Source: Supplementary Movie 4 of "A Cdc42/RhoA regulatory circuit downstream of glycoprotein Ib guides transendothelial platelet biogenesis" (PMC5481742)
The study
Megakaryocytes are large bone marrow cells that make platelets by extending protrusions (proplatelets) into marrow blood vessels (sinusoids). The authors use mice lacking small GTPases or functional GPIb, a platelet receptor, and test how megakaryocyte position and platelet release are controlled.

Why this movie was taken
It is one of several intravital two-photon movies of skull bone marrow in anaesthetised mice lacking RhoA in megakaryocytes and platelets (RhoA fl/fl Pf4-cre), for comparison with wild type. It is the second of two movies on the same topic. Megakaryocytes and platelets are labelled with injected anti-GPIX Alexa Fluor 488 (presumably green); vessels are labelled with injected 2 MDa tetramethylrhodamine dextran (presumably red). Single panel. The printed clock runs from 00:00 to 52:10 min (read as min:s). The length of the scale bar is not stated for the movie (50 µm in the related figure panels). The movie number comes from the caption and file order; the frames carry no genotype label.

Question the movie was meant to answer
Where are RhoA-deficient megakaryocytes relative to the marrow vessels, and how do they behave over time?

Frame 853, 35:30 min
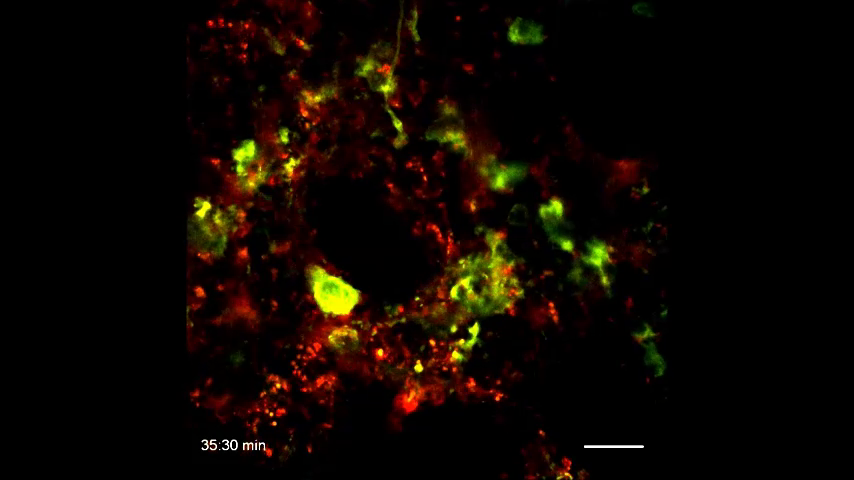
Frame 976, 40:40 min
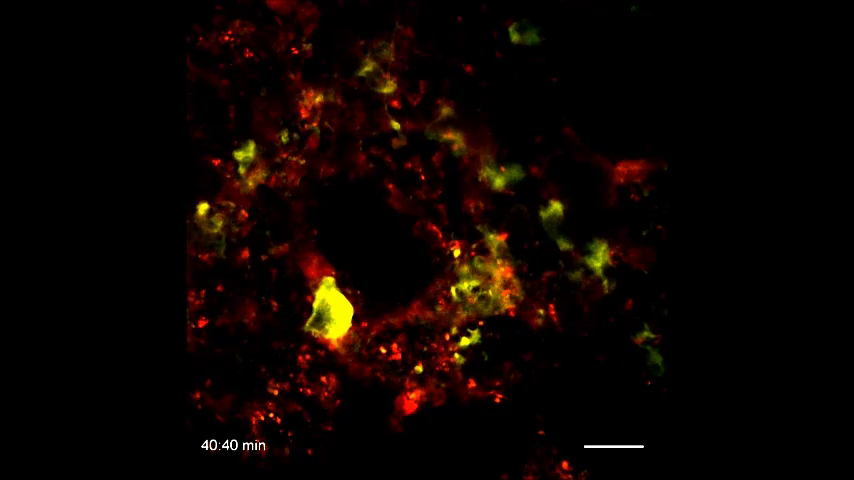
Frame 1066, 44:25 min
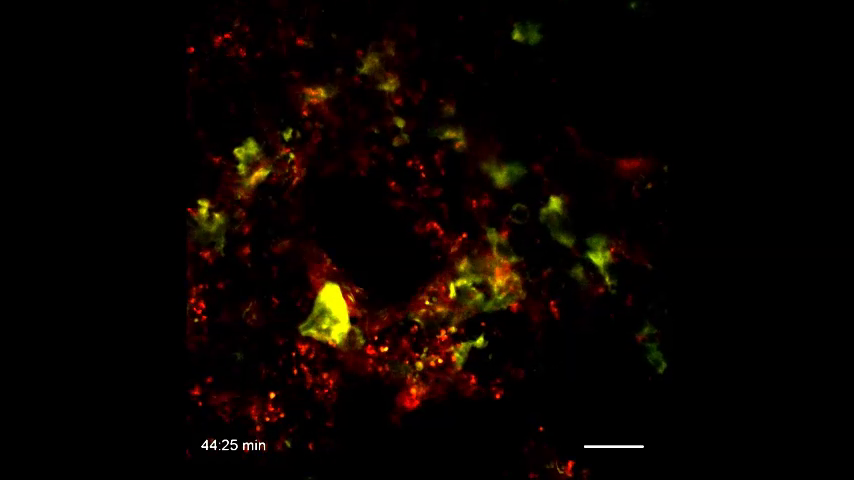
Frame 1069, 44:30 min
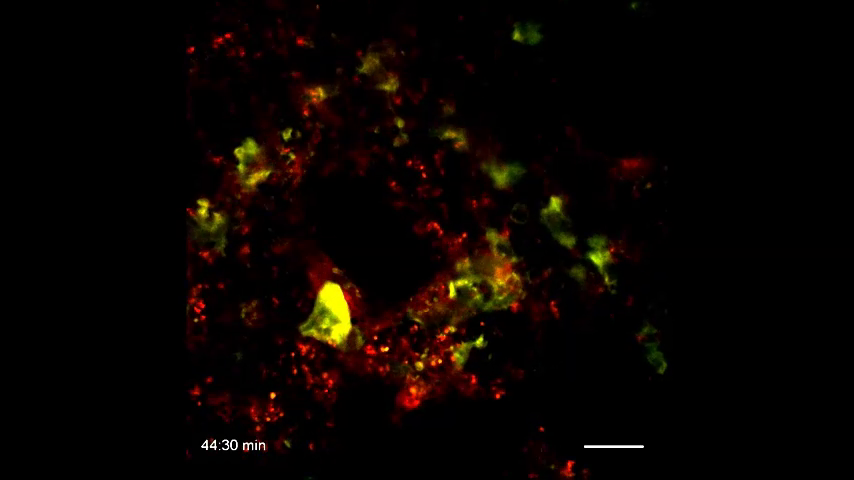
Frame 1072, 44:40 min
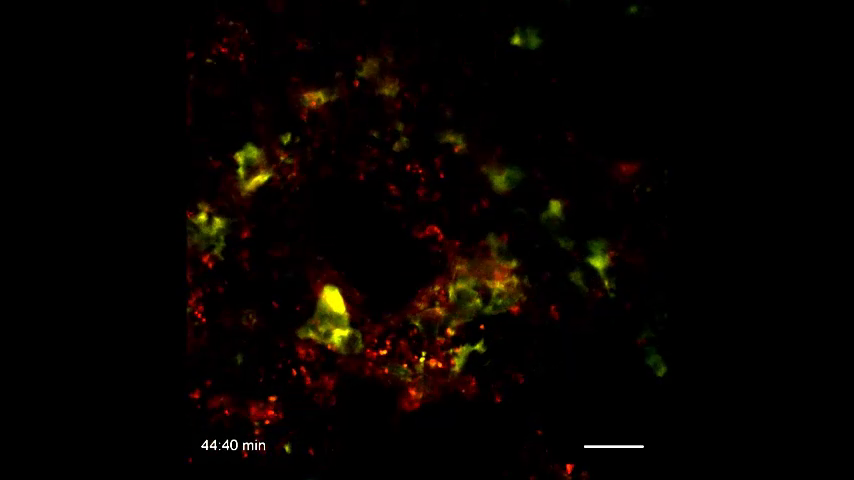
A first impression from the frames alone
The cell's vacated footprint later fills with dextran, marking it as vessel lumen, but only after a delay. Seen: the space the cell leaves stays dim from about 31 to 38 min, then becomes strongly dextran-positive from about 39 min, up to the cell's rear. Inference: a space the cell once occupied that fills with plasma tracer is stronger evidence that the cell was inside the lumen from the start than overlap in one plane is. The delay is unexplained: the segment may have been collapsed, filled with unlabelled cells or cut off from flow until the collision. The bright dextran also switches from the cell's front side to its rear side around the collision, suggesting that pressure or the feeding branch changed.

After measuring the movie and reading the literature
Bright "refilled" space is mostly a detector fault
In one movie, the red body that seems to fill the space behind a moving megakaryocyte at 39-40 min is mostly the cell itself with its green signal missing; only a small patch of vessel dye brightens behind it, and most of the vacated space goes dark.

Not tested: depth, flow and the vessel wall, because the movie is one plane with no wall marker. All counts below are one megakaryocyte in one movie, plus one fragment in another.

The claim was that the space a travelling megakaryocyte leaves stays dim and then fills with vessel dye from about 39 min, proving that the cell had been in the vessel.

The most striking part is not biology. In frames 940-970, and once more in 1003, green is missing from a straight-edged image strip: 12 of 418 sampled frames, with no intermediate cases. Inside the cell green falls from 177 to under 7 while red stays near 180. In 12 of 12 of these frames most of the red body (77-96%) lies inside the cell's own outline from just before. It is the megakaryocyte without its green signal. Detector overload would explain this, but that cause is inferred.

A smaller red patch does appear behind the stopped cell, rising from 52 to about 116 and fading to 38. It starts before the blackout and is not shared by three other vessels, although it follows the nearby junction weakly. Plasma in this vessel is likely; local focus change or glow is not excluded. Most of the footprint does the opposite and darkens to about 3, as does the vessel behind it, from 86 to 4-5.

The delay is not supported. The vessel behind the cell carried dye for the first 28 minutes and then dropped in whole-field steps. In favour of a delay, the part nearest the cell dips and partly returns. As a check that the method can see a vacated lumen, I measured a fragment leaving in Movie 5: 3 of 3 spots were dye-positive without a visible delay, 47-82 against 6 in background.

The cell was still probably in the lumen. Movie 3 shows the same field, probably just earlier: the same stretch is bright with dye and crossed by green specks before the cell outline appears at 10-12 min. A cell out of plane remains possible. Movies 3 and 4 thus seem to show one cell, not two examples.

The paper already states adhesion inside the lumen and draws the vessel walls around what appears to be this cell in Fig. 3f, with electron microscopy and counts in Supplementary Figs 5 and 6. PMC6211653, the nearest other paper opened, has large megakaryocyte pieces in sinusoids. A switch of pressure or branch was not shown. The finding is mainly an artefact added to a known result.

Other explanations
A. True delayed refilling of a collapsed or cut-off segment. For: the nearer part dips to 34 and returns to 68. Against: the stretch was dextran-positive earlier in Movies 3 and 4, and the far part ends dark; in Movie 5 there is no delay, 3 of 3 spots. 0.1.
B. Focus or tissue drift. For: about 10 px lateral drift and whole-field steps; the dark-hole side brightens too. Against: no shared rise in three other vessels. It could explain the small patch, 0.25, and it or dye loss could explain the dark footprint.
C. Glow or spill-over from the saturated cell into the patch. For: the patch touches a cell saturated in red; its low green after 976 is less decisive because green gain was cut, and during the blackout green is uninformative. Against: before the blackout (920-937) green there is 6.5 while red is 65; the marrow-side ring does not rise. 0.1.
D. Pressure or feeding branch switches at the collision. For: front ring falls 127 to 57 while the rear rises 38 to 95. Against: the front zone is covered by the cell and its neighbour; bright patches came and went around this cell in Movie 3. No flow was measured. 0.1.

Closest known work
PMC5481742 (source; passages opened): already concludes that these cells sit in the lumen; it does not, in what I read, analyse dextran in the vacated space. PMC6211653 (passages opened): nearest other paper; intravital CLEM of large megakaryocyte protrusions and free large fragments in sinusoids, citing older work on whole cells crossing; no vacated-space dye test in the passages read. PMC5527048, PMC12507435, PMC8063926, PMC3720647: search openings only, not opened. What is left as new: only the detector fault in Movie 4 and the shared field of Movies 3 and 4, which are remarks on the data, not biology.

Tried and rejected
Dividing red by the field mean did not rescue a fill of the far footprint. The cell mask fails or merges near frames 721-760 and at 1003, so single-frame spikes in a check are ignored. The marrow-side ring drops from 52 to 22 exactly when the outline switches to the 937/976 union, so that drop may be a mask effect. Movie 3 best matches the start of Movie 4 (green correlation at 25 min of Movie 3: 0.83 with frame 1, 0.52-0.81 with later frames; but only 0.70 for the last Movie 3 frames, which are out of focus): consecutive recording is inferred and the gap unknown. Red in the Movie 3 stretch was low at some times (52-100 in the first 3 min). Five searches gave no closer report.

